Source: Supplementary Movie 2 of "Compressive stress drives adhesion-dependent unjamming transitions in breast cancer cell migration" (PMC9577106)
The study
The authors grow confluent sheets of breast epithelial cells, non-tumorigenic MCF10A (human) or metastatic 4T1 (mouse mammary cancer), scratch them, and film them with or without a vertical load, to test what mechanical compression does to collective migration.

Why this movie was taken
It is the control (0 Pa) for 4T1 cells. For the control condition the methods describe an agarose gel cushion without the weight. The confluent monolayer was scratched with a p-200 pipette tip. Nuclei are labelled with Hoechst 33342 (shown in grey/white); cell bodies and membranes are not labelled. Single panel, wide-field fluorescence, 4x objective on an automated plate reader. One frame every 30 min, 31 frames; the printed clock (read as h:min) runs from 00:00 to 15:00. No scale bar is visible in the frames.

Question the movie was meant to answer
How do uncompressed 4T1 cells at the wound edges and in the rest of the sheet behave after a scratch, and what happens to the wound area over time?

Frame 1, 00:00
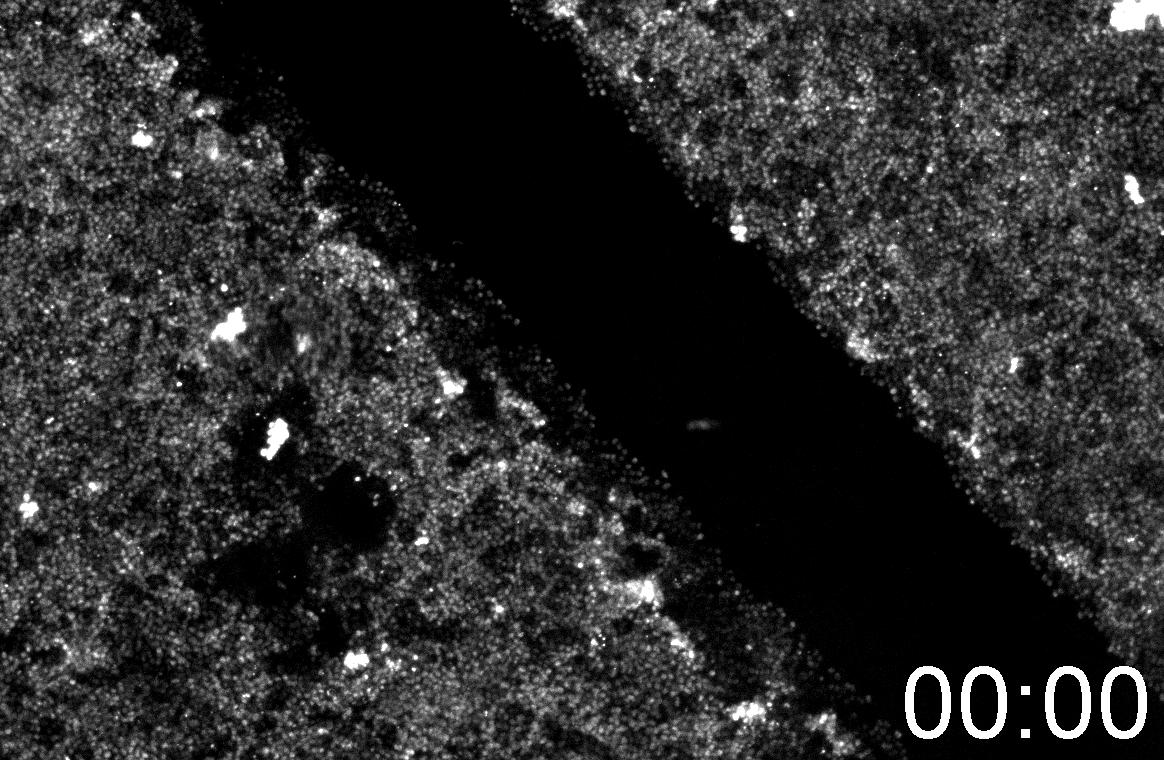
This is a crowded sheet of 4T1 mouse mammary cancer cells, cut by a pipette tip and about to be followed without added load. 4T1 cells are metastatic yet are known to retain E-cadherin, so neighbours can pull on one another and move as a group. In scratched sheets generally, cells at a new free edge lose contact on one side, extend Rac- and actin-driven lamellipodia, grip the substrate through integrins, and draw followers along; division can add cells behind them. Hoechst binds DNA, so the movie reports where nuclei are, while protrusions and junctions stay invisible. This 0 Pa run gives the baseline against which compression is judged.

At clock zero the wound is open along its whole length and essentially free of nuclei, so closure will have to come from the margins. The two margins differ: on the upper-right side densely packed nuclei stop abruptly, whereas the lower-left sheet ends in a fringe of sparser, dimmer nuclei ahead of a brighter, crowded border. That fringe may be cells thinned by the tip, or cells that had already begun spreading before filming. The lower-left sheet also has a few internal gaps, and the very bright clumps are probably piled-up or dying cells.

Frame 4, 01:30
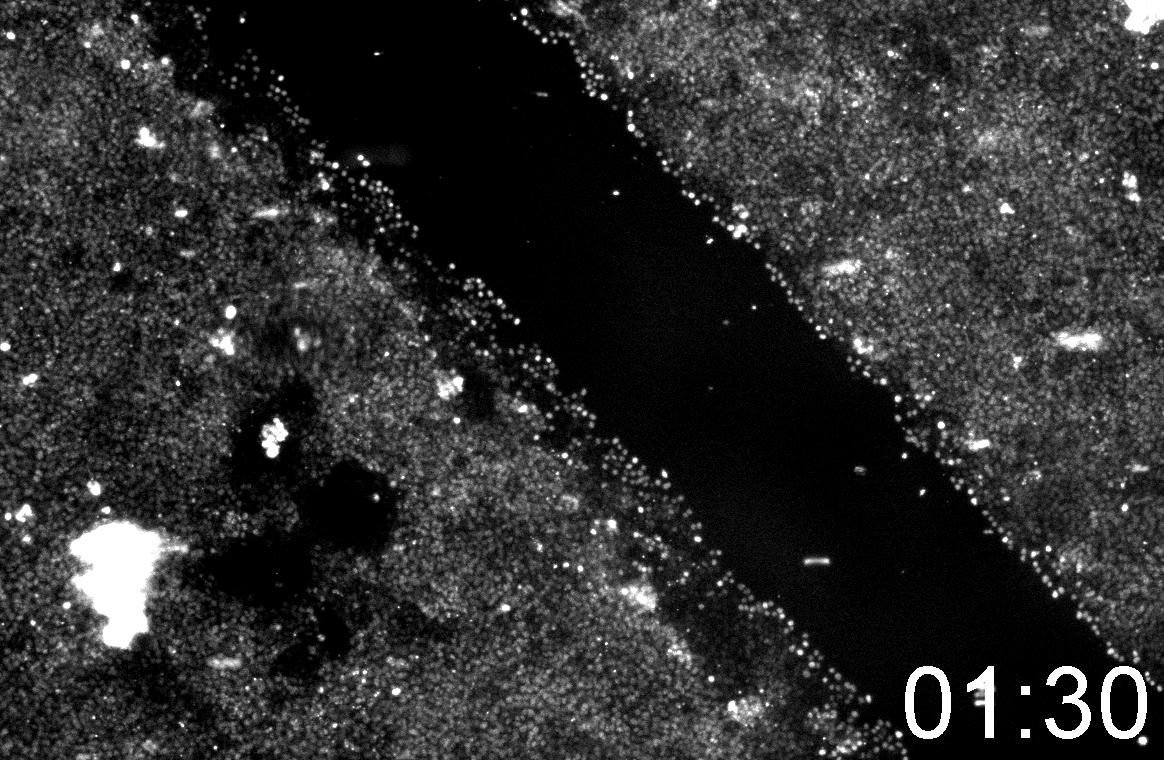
The 4T1 cells are still in a lag phase: after 90 minutes neither margin has moved measurably into the wound, and the gaps inside the lower-left sheet keep their outlines. In scratched epithelia generally, edge cells need time to recover from tearing, polarize and build traction, so some of this may be under way in the unlabelled cell bodies.

What changes is the Hoechst signal. Nuclei along both margins brighten from about 01:00, including the once-dim lower-left fringe, while the interior loses its patchiness. Cells at a free edge are probably taking up more dye; chromatin condensation or damage in scraped cells could add to it, and a focus shift could contribute to the evening-out. Brightness is therefore no measure of migration here.

The huge bright mass over the lower-left sheet appears within one 30-minute interval, far too fast for growth, so it is probably a drifting clump of detached or dead cells. The streaked specks inside the wound are likewise probably floating, not migrants.

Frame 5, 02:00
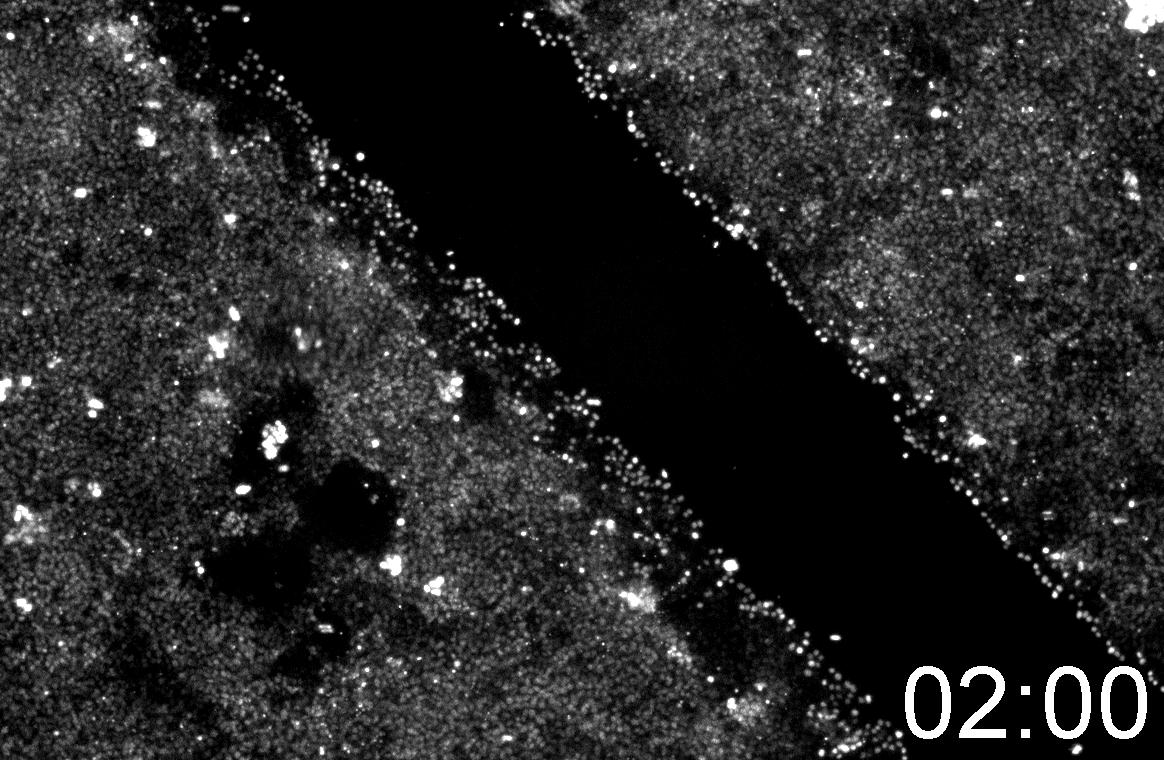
The 4T1 sheet is still in its lag phase at two hours: nuclei on both margins, including the sparse lower-left fringe, hold nearly the same positions, and the internal gaps keep their outlines. Any polarization or lamellipodial spreading now under way is confined to the unlabelled cell bodies, or is too small to have carried nuclei forward. Gaps that stay open also suggest that cells around them are not yet spreading into free space.

The huge bright mass has gone within 30 minutes, and crowded nuclei lie where it was, which supports the idea of detached material drifting over a living sheet. The streaked specks in the wound have cleared too, so they were not migrating cells. By contrast, the bright nuclear cluster in one internal gap stays put and is probably attached. Smaller bright clumps appear elsewhere over the sheet, probably loose or dying cells resettling; division would not produce whole clumps this quickly.

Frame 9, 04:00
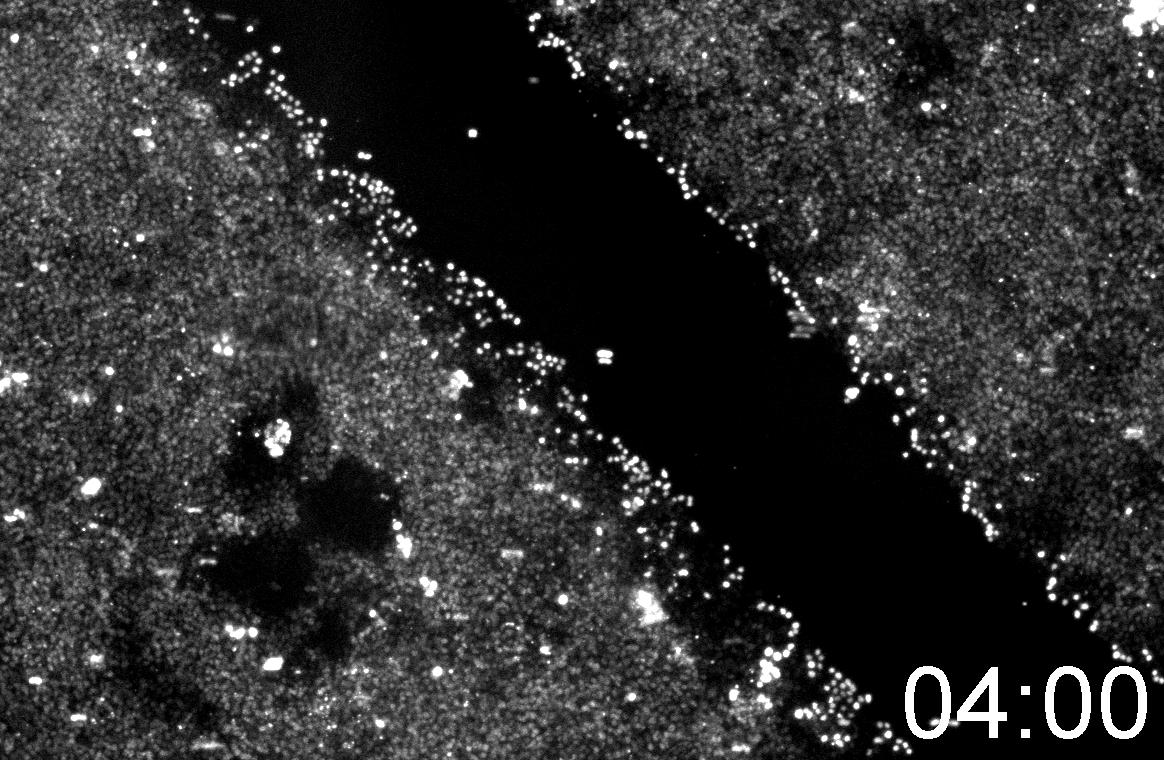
The 4T1 sheet is still essentially in its lag phase at four hours. On average neither front has gone forward by more than about half a nuclear diameter since 02:00, although a few stretches of the upper-right margin stand slightly ahead. Toward 04:00 the lower-left border begins to creep toward the wound, at the limit of what these frames resolve. The large internal gaps persist.

Meanwhile the margins reorganize in place. Edge nuclei on both sides keep brightening, while the number of bright ones stays about the same, so no general loss of edge cells has begun. The upper-right row, nearly a continuous string of nuclei at 02:00, becomes interrupted and scalloped, and the lower-left fringe draws into brighter clusters and short chains, most clearly from 03:00 onward. Local contraction of edge cells, pulled together through their contacts, would open notches between them without killing any; a few injured cells may also have gone.

The notches form without neighbouring nuclei pushing into the wound, so they do not look like leader-cell fingers. The isolated bright bodies inside the wound change position between frames, so they are probably floating rather than crawling.

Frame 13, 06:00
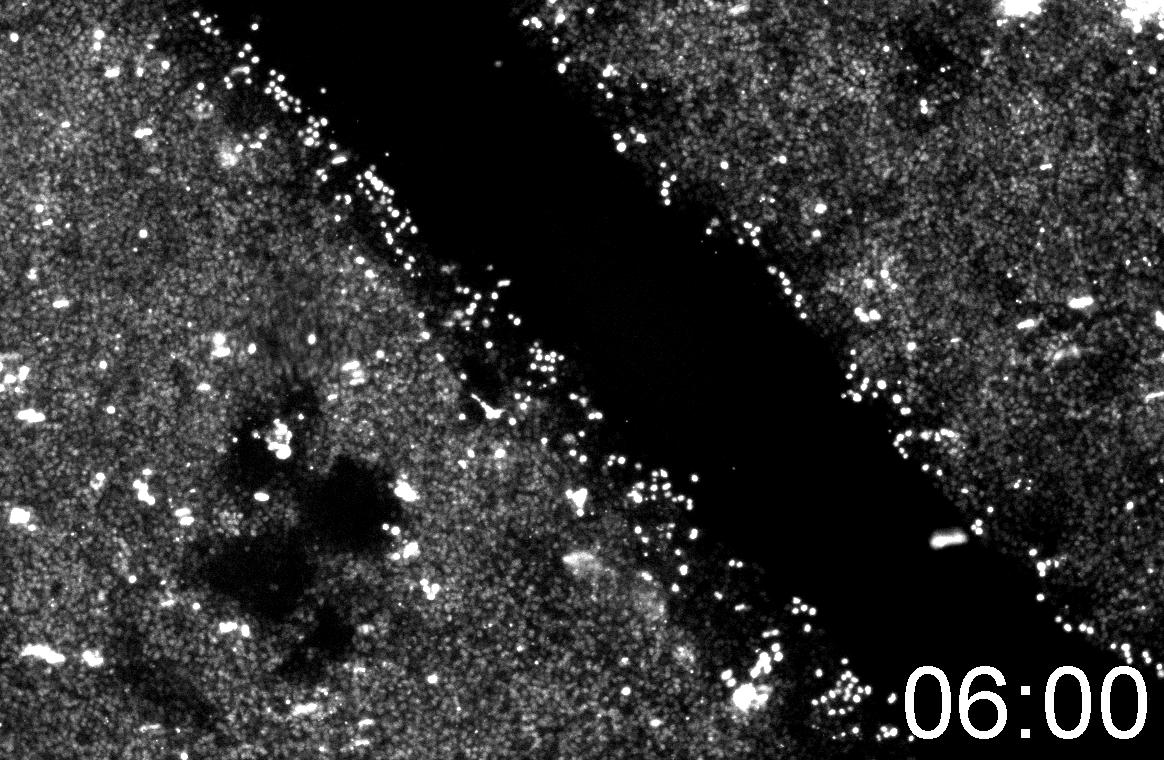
The 4T1 sheet begins to close the wound between 04:00 and 06:00. Faint, living nuclei of the upper-right sheet start moving into the wound from about 04:30 and the front there is roughly one nuclear diameter further in at 06:00, although a middle stretch lags. The layer behind moves the same way more slowly. On the lower-left the border also creeps inward, but the outer front of the fringe barely advances. The wound is a few percent narrower than at 04:00, and no stretch has clearly widened.

Bright nuclei of the lower-left fringe disappear over the same time, most clearly after 05:00, and those left draw into tighter clusters with nucleus-poor spaces behind them. Bright nuclei thinning out without moving forward fits edge cells dying and detaching. The marginal brightening that I first put down mainly to dye uptake now looks more like chromatin condensation or membrane damage. Scraping injury is a likely cause, since delayed apoptosis follows physical scratching in another epithelial sheet (PMC3167843), and Hoechst phototoxicity could add to it; a death marker would be needed to tell.

Deep behind the edge the sheet stays dense and still, and its internal gaps do not fill. Some bright bodies on its surface stay in place, probably dying or rounded attached cells, while others come and go like loose debris.

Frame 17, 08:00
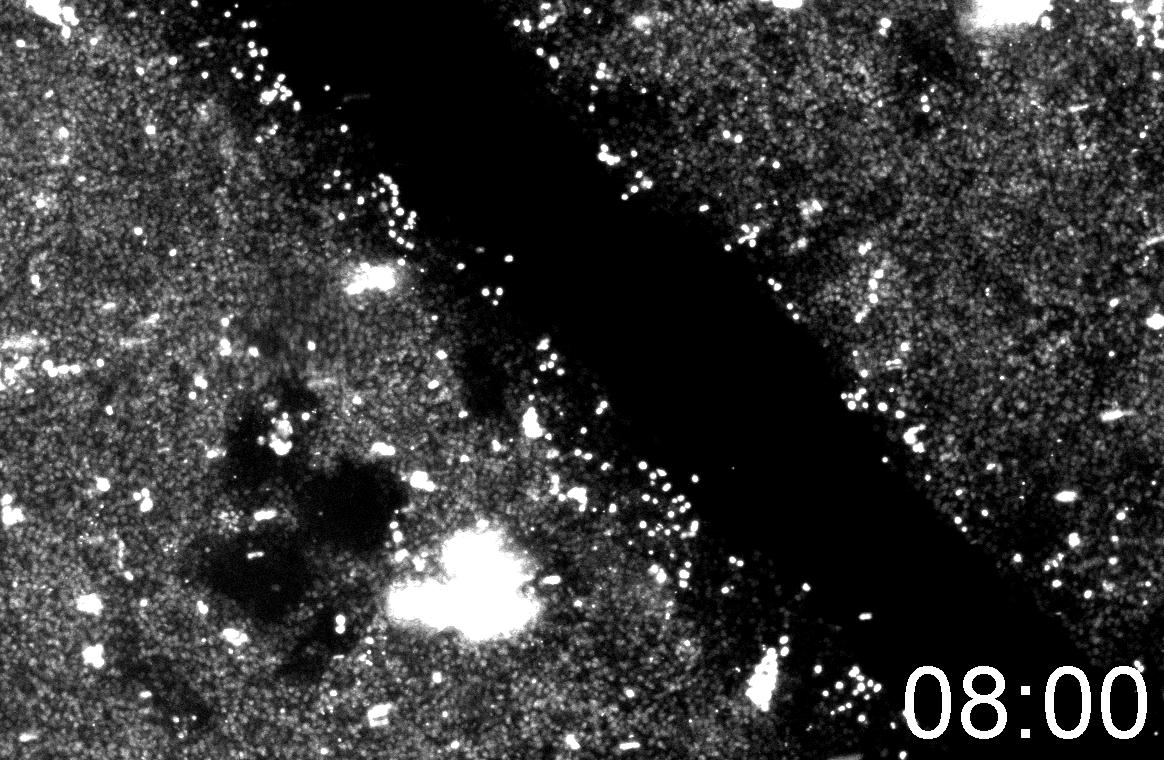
Both living 4T1 fronts are now advancing, the upper-right one faster. Faint nuclei along most of that margin have moved about two nuclear diameters into the wound since 06:00, and two bright groups on its upper stretch are carried inward with them; the middle stretch lags. On the lower-left, dim nuclei appear ahead of several bright fringe cells, an advance of about one nuclear diameter at most. The wound is down to about 85% of its starting width.

Movement is fastest at the edges, slower ten to twenty nuclei behind them and nearly absent deep in the sheet. That gradient fits edge cells crawling and drawing followers along through cell contacts, with the layer stretching as it goes; pushing from the crowded sheet could contribute.

The bright fringe cells on the lower-left keep disappearing in groups. One loose group is mostly gone by 07:30, and its neighbour draws together, then drops to a few nuclei by 08:00. Abrupt loss without forward movement fits detachment of dying cells, perhaps after contraction breaks their adhesions, while the faint living layer takes over the front.

The internal gaps stay fixed. The huge mass appearing by 08:00 is probably drifting debris again.

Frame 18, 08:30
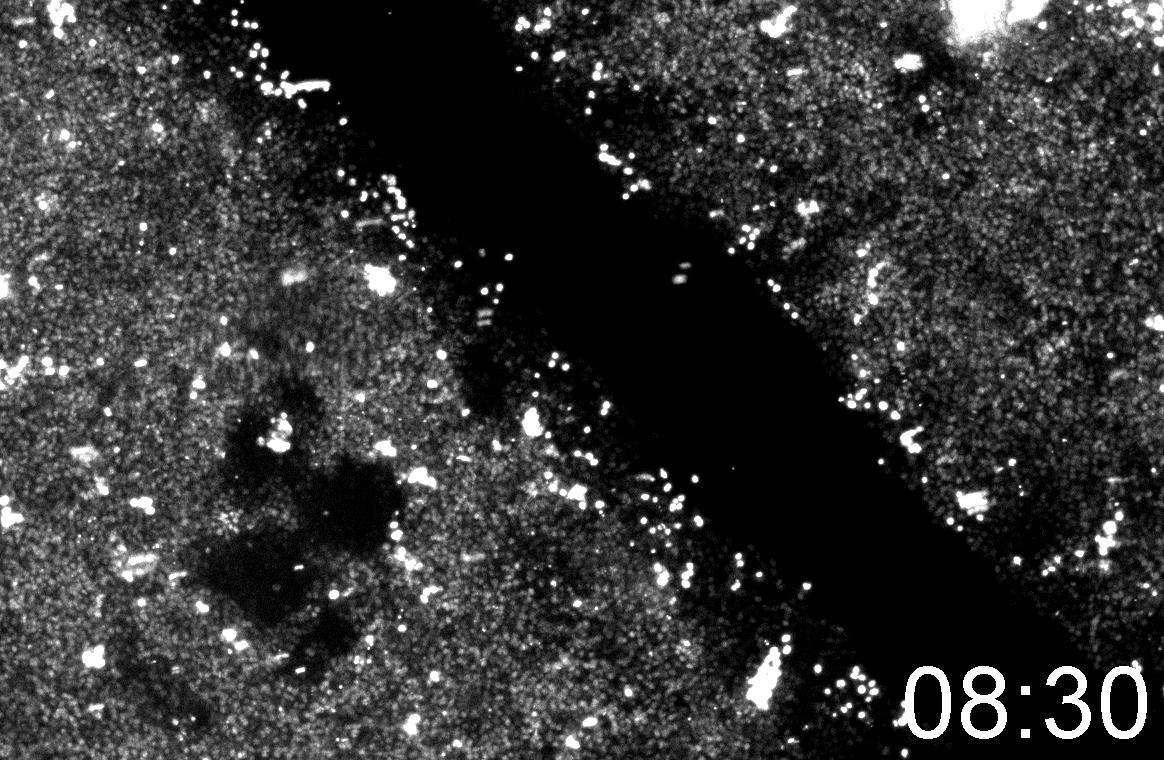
The 4T1 sheet keeps closing at an unhurried pace, so a single half hour shows little: the faint upper-right front goes forward by about half a nuclear diameter and the lower-left front by less. The layer behind both edges continues to move toward the wound, as in the previous two hours.

The huge bright mass has gone, and the cells beneath it form a continuous, crowded layer with no new hole. This confirms that it was loose material lying over the sheet, and its departure did not visibly tear cells away.

The two bright groups on the upper-right margin shift very little over this interval, and the bright groups of the lower-left fringe mostly stay put. They are a poor guide to the front, because dim nuclei now lie beside and beyond them.

The internal gaps keep their outlines, and the bright nuclei along the rim of one and the cluster inside another remain in place, so these are probably attached, perhaps dying, cells. Cells bordering these gaps do not bring nuclei into the free space, unlike those at the wound. The streaked bodies newly in the wound are probably floating.

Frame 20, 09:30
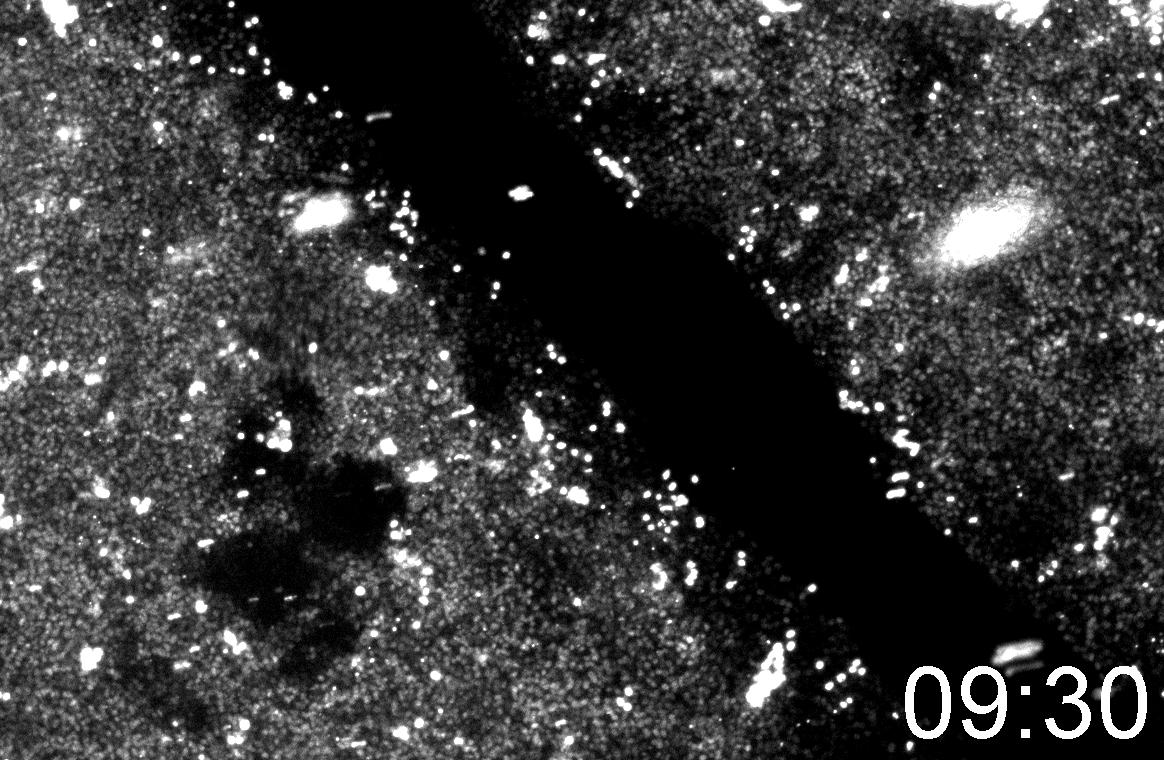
The 4T1 wound keeps closing from both sides. Over this hour the faint front of the upper-right sheet goes forward by about one nuclear diameter, and the lower-left front by about half of one, leaving roughly three quarters of the starting width. The sheet behind the edges is moving toward the wound about as fast as it has in the film so far. This steady, broad advance fits many edge cells crawling together rather than a few leaders.

The internal gaps hold their shape, so free space alone does not set cells moving here.

Bright material turns over on its own schedule. A compact clump just behind the lower stretch of the upper-right margin, present at 08:30, is gone by 09:00; it appeared in one frame only over a continuous layer of faint nuclei, so it was probably drifting debris. The bright group at the far lower end of the lower-left fringe loosens and loses members by 09:30, probably dying or weakly attached cells leaving.

On the upper-right margin, the two bright groups draw together into a short row along the edge, probably through local contraction or loosening grip. The huge mass now over the upper-right sheet is probably drifting material again, and the nearby dimmer patches need not mean cell loss, since focus may have shifted.

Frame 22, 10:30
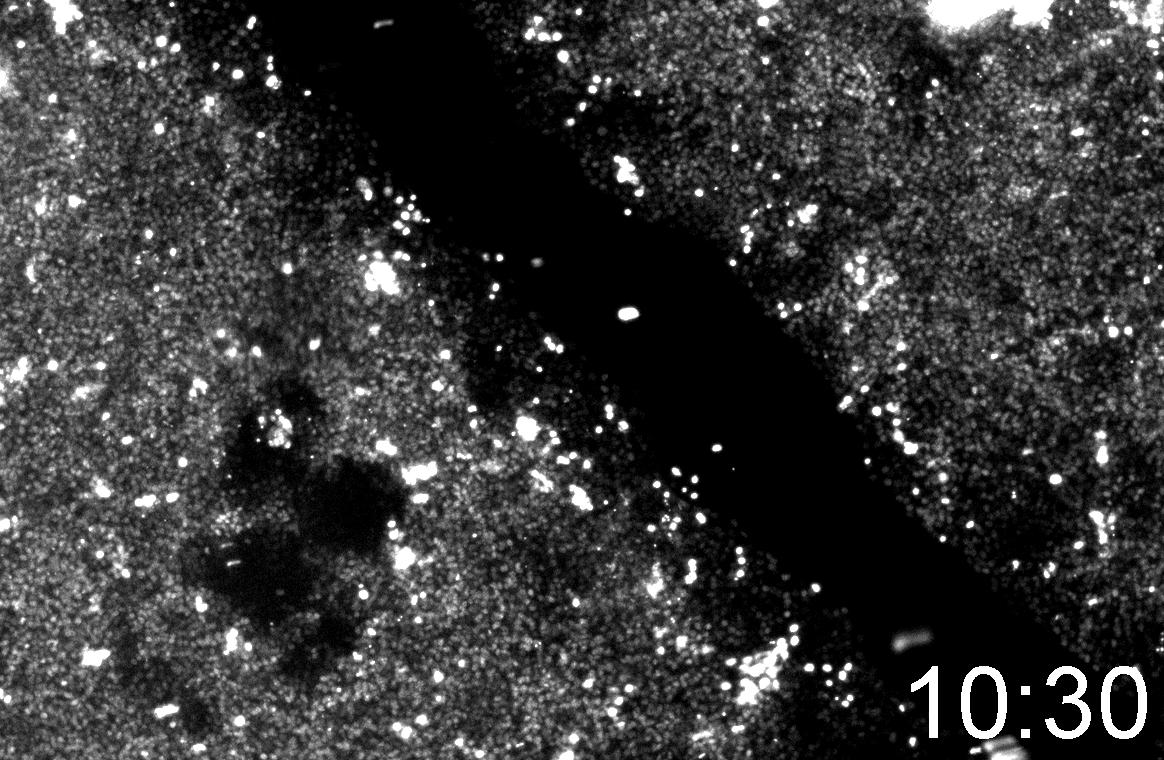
The 4T1 wound remains open at 10:30 but has lost almost 30% of its width, and both living fronts keep advancing. Over this hour the faint upper-right front gains more than one nuclear diameter and the lower-left front about one. Isolated bright edge nuclei on the lower stretch of the upper-right margin shift toward the wound by somewhat less, and faint nuclei pass beyond bright ones on the upper stretch. The leading cells therefore gain on those just behind them, which fits crawling with spreading at the front; relaxation of a crowded layer outward could add to it. The internal gaps still do not fill.

Bright cells change faster, and in opposite ways. On the upper-right margin, the short row that had been drawing together collapses into a compact clump between 10:00 and 10:30, consistent with contraction or loss of substrate grip. Over the same half hour, the dense clump in the lower-left fringe opens into separate nuclei, probably because dying or piled-up cells lose cohesion; active dispersal is possible.

The mass over the upper-right sheet is gone by 10:00, leaving continuous crowded nuclei, so it too was loose material.

